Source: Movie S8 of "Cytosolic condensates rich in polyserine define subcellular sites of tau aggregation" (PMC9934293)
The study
The authors use HEK293 tau biosensor cells, which stably express fluorescently tagged tau repeat domain (K18) with the P301S mutation. They add tau seeds from the brains of tau transgenic mice (Tg2541) by lipofection, which makes the tagged tau form bright aggregates, and ask how proteins normally found in nuclear speckles relate to these aggregates.

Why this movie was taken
It is one of several live recordings made to follow tau and the nuclear speckle protein PNN together in the same cells after seeding. PNN carries a Halo tag at its endogenous gene and is labelled with a Halo dye (called red in the caption, magenta in the frames). Tau-YFP is green and DNA (Hoechst) is blue; magenta and green overlap looks white. Single merged panel. The printed clock, read as hours:minutes, runs from 00:00 to about 23:40, with frames about 10 min apart; zero is the start of imaging. Scale bar 10 µm.

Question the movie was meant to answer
Where are PNN and tau in these cells over time, and does the position of either one change relative to the other, and if so when and how fast?

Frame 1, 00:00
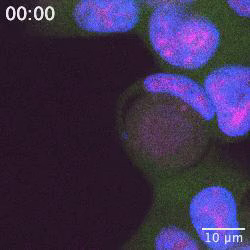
These HEK293 cells carry a soluble tau fragment, the P301S repeat domain fused to YFP, that stays dispersed until a misfolded seed templates it into fibrils. PNN normally works in the nucleus, concentrated with splicing factors in speckles, condensates that exchange protein with the nucleoplasm. Because PNN is made in the cytoplasm and imported, an aggregate there could capture new PNN or draw on the nuclear pool. The experiment asks whether seeded tau changes where PNN resides.

At the start of imaging, the two proteins are largely in separate compartments. Tau is dim and even through the cytoplasm, with no bright inclusion, so seeds may be present but have not yet converted a visible amount of tau in this plane. PNN lies inside the Hoechst-stained nuclei, in irregular patches over a weaker nucleoplasmic pool, as expected for speckles.

One nucleus is bent into a crescent around a rounded body nearly 20 µm wide, which has weak tau signal, a diffuse PNN-channel haze and almost no DNA stain. It lacks the condensed chromosomes of a mitotic cell; it may be an engulfed or dying cell, or a large vacuole. A faint PNN-channel spot beside the crescent lies outside the DNA, but debris or free dye could explain it.

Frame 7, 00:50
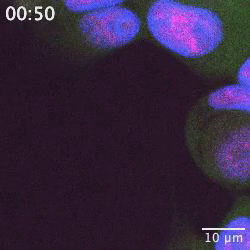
Tau and PNN remain in separate compartments 50 minutes in: tau is diffuse in the cytoplasm with no inclusion in this plane, and PNN stays in the nuclei. In the upper nucleus, scattered PNN patches give way to a broader central band. Speckles can fuse, but that nucleus also changes outline, so rotation or a shift in focal plane could explain it. The PNN-channel spot beside the crescent nucleus is not seen again, so it is no evidence of export.

The main activity is cell movement. The crescent-nucleus cell and its partner withdraw about 16 µm from the open area, mostly after 00:20, and the cell below pulls back too. The upper nuclei move much less, so this is local retraction, not stage drift.

The rounded body now shows clearer DNA stain and patchy PNN, so it is probably a second cell's nucleus coming into focus, not a vacuole. Its fit against the crescent suggests a cell-in-cell arrangement, though simple overlap remains possible.

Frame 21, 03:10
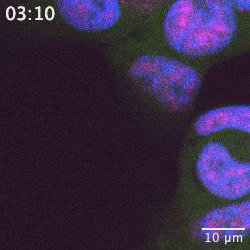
Three hours in, no tau inclusion is visible in this plane: tau stays diffuse in the cytoplasm and PNN stays in nuclear patches. Any seed is still below visible aggregation, so this serves as a baseline. The broad PNN band in the upper nucleus has given way to separate patches as the nucleus rounds up, so the band was not lasting speckle fusion; rotation or focus probably contributes. A faint PNN-channel haze between the upper nuclei has little DNA stain, and an out-of-focus nucleus could explain it.

The cells keep crawling. The dim upper cell stalls until about 02:20, then moves its nucleus roughly 12 µm toward the opening in 50 minutes. The crescent-nucleus cell nears the upper cells by 02:50, then pulls about 10 µm away in 20 minutes. The earlier retraction was therefore temporary.

The rounded body is a nucleus, now kidney-shaped and facing the crescent across tau-containing cytoplasm. This weakens the cell-in-cell reading: adjacent cells or one binucleate cell would fit.

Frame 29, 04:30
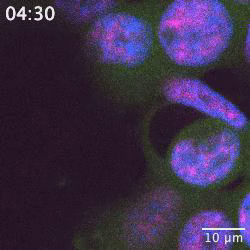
The cell with the crescent nucleus probably holds a whole neighbour inside a vacuole, so I was wrong to weaken the cell-in-cell reading at 03:10. A tau-free space appears beside the kidney-shaped nucleus by 03:20, separates the two nuclei by 03:40 and is about 10 µm wide by 04:30. A rim of tau-containing cytoplasm only about 2 µm thick bounds it and runs up to the crescent nucleus, while the inner cell keeps its own cytoplasm. The crescent straightens as the space opens, as if less compressed. In entosis, living cells enter neighbours this way, but a cell wrapped around its neighbour could look similar in one plane.

The inner cell's intact nucleus and PNN patches show no sign of degradation. The upper cell reverses, its nucleus moving about 11 µm away from the opening after 04:00.

No tau inclusion appears and PNN stays nuclear. The lower nucleus dims in both DNA and PNN, which suggests focus rather than PNN loss.

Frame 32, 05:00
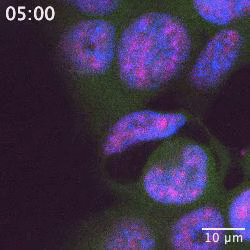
The inner cell now looks more fully enclosed, which strengthens the cell-in-cell reading. By 05:00 a second gap has opened on its far side, and a thin rim of tau-containing cytoplasm runs from the crescent nucleus's tip around it, enclosing most of the inner cell in this plane. The host nucleus moves about 16 µm at a steady pace toward the open area and tilts, sliding partway around the vacuole. It also bends again while the space persists, so its straightening at 04:30 was not lasting relief from compression. The inner nucleus travels about half as far and is briefly more lobed, but its DNA and PNN patches stay intact.

The upper cells also advance, while a lower neighbour moves little, so cell migration probably contributes.

Tau remains diffuse, with no inclusion, and PNN remains nuclear. One bright PNN patch persists near the host nucleus's tip, consistent with a lasting speckle. A small PNN-channel spot outside DNA appears only at 05:00 and could be debris.

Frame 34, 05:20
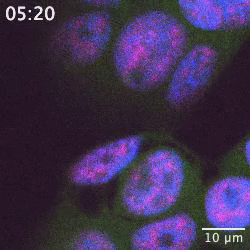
The enclosed cell is probably turning inside its host. Its nucleus changes from kidney-shaped to oval as the notch fills, first with a blurred, weakly stained lobe at 05:10 and then with a clearer one. PNN and DNA appear there together, so this is nucleus rolling or reshaping through the focal plane, not PNN spreading into cytoplasm. The tau-free space below the host nucleus shrinks, while the thin rim on the far side persists, so the inner cell has probably shifted within the vacuole. The host nucleus straightens into a spindle, then widens, and keeps its bright PNN patch near one tip.

The pair also travels with its lower neighbours: host and lower nuclei move roughly 8–11 µm, while the large upper nucleus barely moves. Tau-containing cytoplasm between the groups thins, suggesting that contact there is being lost.

Tau forms no inclusion, and PNN stays nuclear. The extranuclear PNN-channel spot is gone by 05:10, giving no support for PNN export.

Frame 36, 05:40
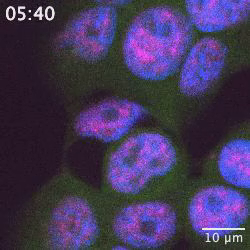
The vacuole beside the host nucleus is refilling, so its shrinkage by 05:20 was temporary. The tau-free space widens by 05:30, then deepens to roughly 9 by 12 µm, still bounded by a thin tau-containing rim. The host nucleus is carried about 9 µm toward the upper cells and becomes broader, while the inner nucleus moves only about 5 µm. Fluid entry or the host stretching around its guest could explain this. The inner nucleus regains a notch, on the side away from the vacuole, so its oval form was also transient; it remains intact.

The upper and lower groups are rejoining. Tau-containing cytoplasm spreads across the gap between them, so contact was not being lost, as I suggested at 05:20.

In the large upper nucleus, the nucleolus-like hole and PNN patches shift position in each frame, and a broad bright patch forms by 05:40. Rotation or focus is likelier than lasting speckle fusion. Tau is still diffuse, and PNN is still nuclear.

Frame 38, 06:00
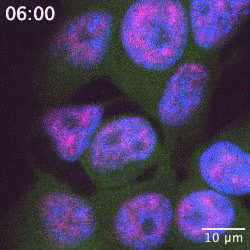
The host's vacuole space is shifting around the enclosed cell, and the cell-in-cell reading gets its best support so far. The large tau-free space narrows to a slit beside the host nucleus, while a crescent opens on the opposite side by 05:50 and a small gap follows below by 06:00. The inner cell, with its own tau-containing cytoplasm, is now outlined around most of its edge. A second gap opens between the pair and the upper cells, leaving a thin tau-containing strip between the two spaces: probably the host's stretched rim, with vacuole inside and intercellular space outside.

The host nucleus swings about 9 µm toward the open area, faster after 05:50, and becomes wedge-shaped against its guest. The inner nucleus follows by about 6 µm and its notch becomes shallower. An upper neighbour's nucleus advances about 8 µm toward the pair.

Tau remains diffuse, and PNN stays nuclear. The large upper nucleus's broad PNN patch breaks into separate patches around the nucleolus-like hole, so it was not lasting speckle fusion.

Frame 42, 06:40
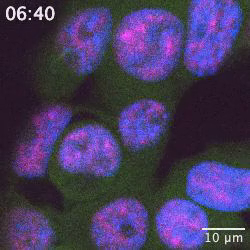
The enclosed cell and its host are being crowded from behind as an upper neighbour closes in. That neighbour's nucleus rounds up and travels about 11 µm, fastest after 06:30, almost reaching the inner nucleus, while the cytoplasm behind it withdraws and widens the space to the right-hand cells. The host and inner nuclei advance about 7–8 µm toward the open area. The upper-left nucleus barely moves, so this is migration.

The space over the inner cell deepens until 06:20, then shrinks to a sliver by 06:40; the one below the host nucleus persists. The host nucleus is probably squeezed against its guest, changing from wedge to narrow rod. With no visible rim on the inner cell's far side, several neighbours could also be surrounding it.

PNN stays nuclear, its patches shifting with nuclear shape and focus. A faint tau brightening at the upper-left nucleus's lower edge appears by 06:30 and remains at 06:40. It is too dim to call an inclusion, but could be an early one.

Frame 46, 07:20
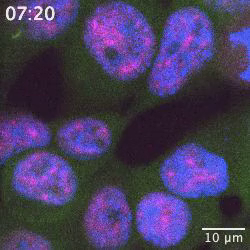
The first convincing tau aggregate has formed: the faint brightening beside the upper-left nucleus sharpens by 06:50 into a thin streak, about 2–3 µm long by 07:20. It keeps beside that nucleus while the cell moves roughly 10 µm, so stray debris is unlikely. Seeded fibrils have probably begun recruiting soluble tau-YFP. The streak now lies just outside the DNA, in cytoplasm, and a weak PNN-channel signal follows its outline at 07:20. It may therefore already hold some PNN, although a streak this dim is hard to read. That cell's nucleus keeps its PNN, so no wholesale relocation accompanies this early aggregate.

A cell entering at the far right is in mitosis, with compact, jagged chromosomes and PNN-channel haze filling its cytoplasm. Speckles normally disperse once the nuclear envelope breaks down, so this PNN release need not involve tau.

Most nuclei shift the same way, probably partly drift, but the enclosed cell and its upper neighbour move farther, and the space below the tau-positive cell widens. The gaps around the inner cell largely close or leave view, leaving its enclosure untested.

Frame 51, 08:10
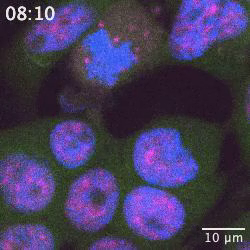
The large upper cell has entered mitosis and released its PNN into the cytoplasm. Its nucleus is intact at 07:20, but by 07:30 its chromosomes form a plate and PNN-channel haze fills the cell, so nuclear envelope breakdown and speckle dispersal fall within that 10-minute gap. Apart from a spot beside the plate at 07:30, PNN stays mostly diffuse until 08:00. By 08:10 several small PNN foci surround the chromosomes and dot the cytoplasm. They are probably mitotic interchromatin granules, in which other dividing cells gather speckle proteins. They carry no visible tau, so cytoplasmic PNN foci alone are not evidence of tau capture.

The plate becomes a broad, ragged mass by 08:10, probably through tilting or disturbed alignment; two separating chromosome sets are not visible. A faint DNA patch near the cell's lower edge from 07:50 could be stray chromosomes or another cell's debris.

The tau streak is clear at 07:30, then fades, more likely leaving focus than dissolving. A tiny tau spot near the upper-right nucleus at 08:00 is only tentative. Interphase PNN stays nuclear.

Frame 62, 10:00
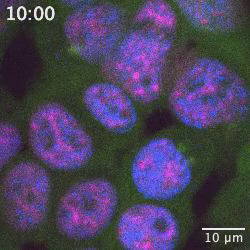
The large mitotic cell has left division and is rebuilding its nucleus, so its PNN release was reversible. Its chromosomes are still compact at 08:30 but decondensed by 08:50, and PNN haze still fills the cytoplasm. PNN then becomes nuclear by about 09:10–09:20, mostly diffuse at first, and gathers into bright patches between 09:40 and 10:00, consistent with re-import followed by speckle reassembly. The new nucleus is large and irregular, with a smaller PNN-containing body beside it. Mitotic slippage or uneven segregation could produce this, but a separation between views or out of focus could have been missed.

The tau aggregate beside the upper-left nucleus returns by 08:30 as small clumps, becomes brightest and more compact around 09:20, then fades, supporting my view that focus hid it earlier. PNN-channel signal follows its brightest clumps outside the DNA at 08:40–09:20, so it probably holds some PNN while its nucleus keeps most. A second tau focus appears beside the lower notched nucleus by about 08:50 and persists to 10:00, with no clear PNN yet. The tiny tau spot near the right-hand nucleus is seen again from 08:40 and brightens at 09:20, so it is probably a third early aggregate.

The large gap between cell groups nearly closes as they move together.

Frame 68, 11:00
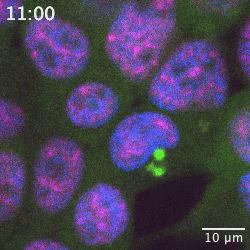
The cell with the second tau focus is rapidly building a large juxtanuclear inclusion, so this aggregate is growing, not merely passing through focus. Two small foci, ring-like at 10:10, persist as the cell moves; one brightens clearly by 10:40, and at 11:00 a round body nearly 3 µm wide lies beside a bright cluster. Fibrils are probably templating soluble tau-YFP and clumping, though focus may exaggerate the growth. The nucleus becomes kidney-shaped around the larger body, through pressing or docking in an existing fold. Its PNN patches shift but stay inside, and neither body clearly contains PNN: in this cell aggregation runs well ahead of any PNN relocation.

A faint ring-like tau focus in the cell to the right, clear from 10:30, probably continues the small spot seen beside that nucleus earlier. A faint PNN-channel ring matches it by 11:00, so here tau and PNN may be gathering together. The first tau-positive cell leaves view as a neighbour's nucleus migrates about 20 µm upward.

PNN haze beside the rebuilt nucleus fades by 11:00. It could be residual cytoplasmic PNN finishing import, or an out-of-focus nucleus.

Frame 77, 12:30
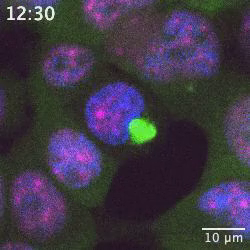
The seeded cell's separate tau bodies come together and grow into one juxtanuclear inclusion while its soluble tau runs down. The round body and the nearby cluster stay distinct at 11:10, touch by 11:20–11:30 and form a lobed mass by 11:50, which is compact and about 6–7 µm wide by 12:30. Cytoplasmic tau around this nucleus matches its neighbours until about 10:40, then falls steadily and levels off near 12:10 while other cells stay constant, so fibrils are probably drawing in the cell's tau-YFP as well as clumping.

The inclusion stays docked as its cell travels about 9 µm and the nucleus becomes rounder and turns its notch. PNN patches remain nuclear, one bright at 12:30, and the growing inclusion gains no PNN signal; a slightly paler nucleus-facing edge could be overlap with the nucleus. The faint tau focus in the right-hand cell barely grows, yet a matching PNN spot accompanies it, clearest at 12:00, although its nucleus is intact.

A PNN-channel haze beside the large right-hand nucleus spreads from 11:50 with little DNA; it could be cytoplasmic PNN or an out-of-focus nucleus. The cell-free gap widens as the cells move.

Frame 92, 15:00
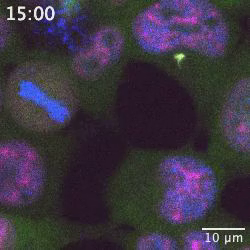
The nucleus beside the large tau inclusion collapses, and its PNN moves into the aggregate in a single 10-minute step. At 12:50 the inclusion is still PNN-poor and indents a nucleus with PNN patches. By 13:00 the DNA has clumped and shrunk from about 130 to 80 µm², PNN has fallen almost to background throughout it, and PNN in the inclusion has jumped, strongest on the side facing the nucleus. The envelope has probably failed, exposing speckle protein to tau. DNA adds almost no signal in the PNN channel, so overlap cannot explain this.

By 13:20 condensed strands of chromatin radiate from the inclusion. Entry into mitosis could look like this and may be the trigger, but no plate forms by 15:00, and only a faint PNN rim surrounds the DNA. A neighbour without a visible inclusion shows the usual pattern: at 14:00 its chromosomes are condensed and PNN fills its cytoplasm, and it has a tight plate by 14:40. The inclusion then blurs and fades as it leaves focus.

The smaller right-hand aggregate sharpens from 12:40 and is about 2 µm wide by 15:00. It carries clear PNN as it grows, although its nucleus stays intact and keeps PNN patches.

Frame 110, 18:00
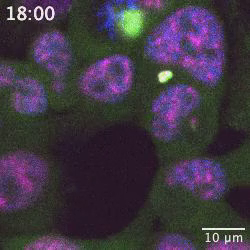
A tau aggregate is probably starting on a PNN granule left over from mitosis, with PNN there first. The lower-right cell condenses its chromosomes between 15:40 and 15:50 and forms two daughters by 16:40. At 16:50 the daughters' cytoplasmic foci are rich in PNN with little tau; most vanish as the nuclei rebuild and PNN becomes patchy in them from 17:30. In one daughter a remaining focus gains tau at 17:20, and at 17:50–18:00 a bright PNN spot with weaker tau lies in its cytoplasm. No spot is seen at 17:40, so this could be a different granule.

The smaller right-hand aggregate gains PNN along with tau, so mitotic release is not required. It goes from a curved streak at 15:30 to a ring at 17:00 and a compact body about 3 µm wide by 18:00, beside a nucleus that stays intact and keeps most of its PNN. It could be capturing newly made protein or a small exported fraction.

The large inclusion returns to focus still holding PNN, well above its level before the nucleus collapsed. Its DNA is still condensed, five hours on, and lies to one side of the tau. By contrast, the neighbour that had formed a plate decondenses by 17:00.

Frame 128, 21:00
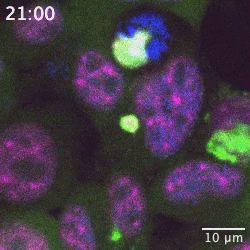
The large tau inclusion keeps the PNN it took up and goes on concentrating it. It blurs and moves partly out of view at 18:10–19:00, then returns and whitens patchily until 21:00, with more PNN than just after the nuclear collapse but no more tau signal. The pallor extends well beyond the DNA. Its rounded host has dark, tau-depleted cytoplasm and chromatin still condensed eight hours after losing its PNN patches, so arrest or death is likely.

The daughter's PNN spot turns into a tau aggregate. PNN and tau are about equal in it at 18:10–18:20, tau dominates by 18:50, and it is a streak at 19:20 and a body over 2 µm wide by 21:00 with little visible PNN. The granule's PNN was probably diluted or lost as tau was added, so an aggregate that looks PNN-poor late may still have begun on PNN.

The smaller aggregate rounds up and grows from about 3 to 4 µm. It becomes richer in tau at the rim while its centre stays pale, perhaps because tau addition now outpaces PNN capture; its cell keeps nuclear PNN patches. A cell entering from the right carries a larger, irregular aggregate that is mostly PNN-poor; its origin was not seen.

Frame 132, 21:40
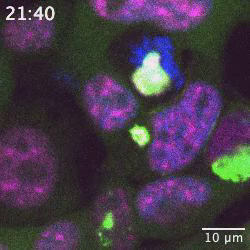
The two PNN-positive aggregates keep their PNN, and the smaller one looks more layered: by 21:40 its centre is whiter inside a greener, angular rim, with little net growth. PNN probably remains in the older core while tau adds at the surface, though a different optical slice could look similar. The neighbouring nucleus keeps its PNN patches, so there is no wholesale nuclear loss.

The large inclusion turns and becomes pear-shaped, its narrow lobe pushing into an arc of condensed chromosomes. The whitest region stays against the DNA as it turns, so overlap contributes, but slightly more pallor across the main body supports further PNN uptake. The host remains rounded, without chromosome separation or nuclear re-formation.

The daughter cell's aggregate lengthens to about 4 µm, and small tau foci appear beside it at 21:30 and persist, suggesting additional growth sites or fragments, or focus. Both it and the bulky right-hand aggregate remain PNN-poor, so tau load alone does not predict recruitment.

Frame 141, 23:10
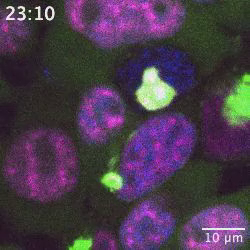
The cell with the large inclusion has lost its condensed chromosomes after more than eight hours, without visibly dividing. Its DNA is still bright and compact at 21:40, softens by 21:50, and by 22:10 becomes a dim, grainy, rounded mass wrapped around the tau, which persists. Mitotic slippage, with the nucleus re-forming around the aggregate, or DNA dispersal in a dying cell could explain this. Almost no PNN returns to this DNA, whereas earlier dividing cells rebuilt nuclear PNN soon after decondensing. The inclusion stays pale, with a white patch now deep in its main body, so PNN is probably retained there rather than merely overlapped by DNA. Reduced import or PNN loss could also contribute.

The smaller aggregate docks against the elongated nucleus and trails faint tau strands. Its pale region is now off-centre, weakening my core-and-rim reading; the nucleus keeps its PNN.

The right-hand aggregate has a dense PNN-poor centre and a looser, slightly paler fringe within diffuse PNN haze, where overlap could mimic recruitment. The daughter's aggregate also remains PNN-poor.

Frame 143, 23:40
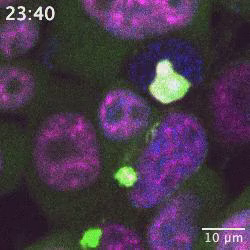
Recording ends with PNN still held in the two pale aggregates, and neither gives it back. The large inclusion keeps its shape, pale narrow lobe and white patch as it and neighbouring cells shift about 3–4 µm together. The patch sits away from the DNA, supporting retained PNN. The host's DNA stays dim and PNN-poor, with neither recovery nor fragmentation, so slippage and death remain unresolved.

The smaller aggregate rounds up, and its pale spot stays off-centre. The nucleus beside it develops a shallow waist, perhaps from pressing, but keeps its PNN. Pale tau strands along that nucleus sharpen, perhaps new fibrils carrying some PNN, though nuclear blur could contribute.

The daughter's aggregate remains PNN-poor beside a PNN-containing nucleus; the right-hand one leaves view, and its PNN haze now looks like a rounded nucleus.

Overall, no single order holds. In the large inclusion tau came first by about four hours, then PNN left the collapsing nucleus and joined it within 10 minutes. In the smaller aggregate the two built up together beside an intact nucleus, and in the daughter a PNN granule probably came before tau.

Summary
Seeded tau templates soluble tau-YFP into juxtanuclear aggregates, and PNN joins them in different ways. At 00:00 tau is diffuse in the cytoplasm and PNN lies in nuclear patches. The first tau focus is convincing by 07:20 and probably carries some PNN by 08:40. A second cell starts PNN-poor foci around 08:50, which merge into one 6–7 µm inclusion by 12:30 as its cytoplasmic tau runs down. Between 12:50 and 13:00 that cell's nucleus collapses: DNA clumps, nuclear PNN falls almost to background and PNN in the inclusion jumps. The inclusion concentrates still more PNN by 20:00 and holds it to 23:40. A smaller aggregate grows with PNN in it from its early stages, beside an intact nucleus. A third starts in a newly divided daughter, probably on a cytoplasmic PNN granule, then becomes mostly tau.

Ordinary mitosis also moves PNN: one cell releases it between 07:20 and 07:30, forms cytoplasmic foci by 08:10 and regains nuclear patches by 10:00, without visible tau capture. Meanwhile the cells keep migrating.

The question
The movie answers this well for one cell. The large inclusion exists for about four hours with PNN still nuclear (08:50–12:50); then PNN leaves the nucleus and merges with tau within one 10-minute interval. PNN in other nuclei does not change in that interval, which argues against an imaging artefact, and the tau signal is equally bright just before, which argues against bleed-through.

Other aggregates differ. In the smaller one PNN is faint at 11:00–12:00 and clear from 12:40, tracking tau. In the daughter, PNN foci at 16:50 precede tau at 17:20, although the spot is not seen at 17:40. Nuclei beside these aggregates keep most of their PNN. A single merged plane cannot measure small nuclear losses, show whether captured PNN was exported or newly made, or time faint signals reliably. With no unseeded cells shown, seed dependence is untested.

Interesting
1. A nucleus collapses and feeds its PNN into tau. PNN joins the aggregate instead of spreading through the cytoplasm, as it does in dividing neighbours. I am confident of the event and its speed, not its cause: entry into mitosis beside the inclusion, or rupture of the nuclear envelope, would both fit. A companion movie shows SRRM2 doing the same. The chromatin stays condensed for nearly nine hours, then disperses without regaining PNN. Lamin and import reporters, a mitotic marker and a death dye, imaged every minute, would separate these.

2. A tau aggregate may start on a mitotic PNN granule. The daughter's spot goes from PNN-rich at 17:50 to mostly tau by 18:50, so the PNN-poor aggregate at 23:40 hides its origin. Confidence is moderate because tracking is broken. Faster z-stacks, and blocking or removing the granules before seeding, would test it.

3. One cell may have enclosed a neighbour. At 05:00 a thin tau-containing rim curves around a cell with an intact nucleus, suggesting entosis. Confidence is moderate; wrapping could look similar. Membrane labels in z-stacks, then ROCK inhibition, would test this.

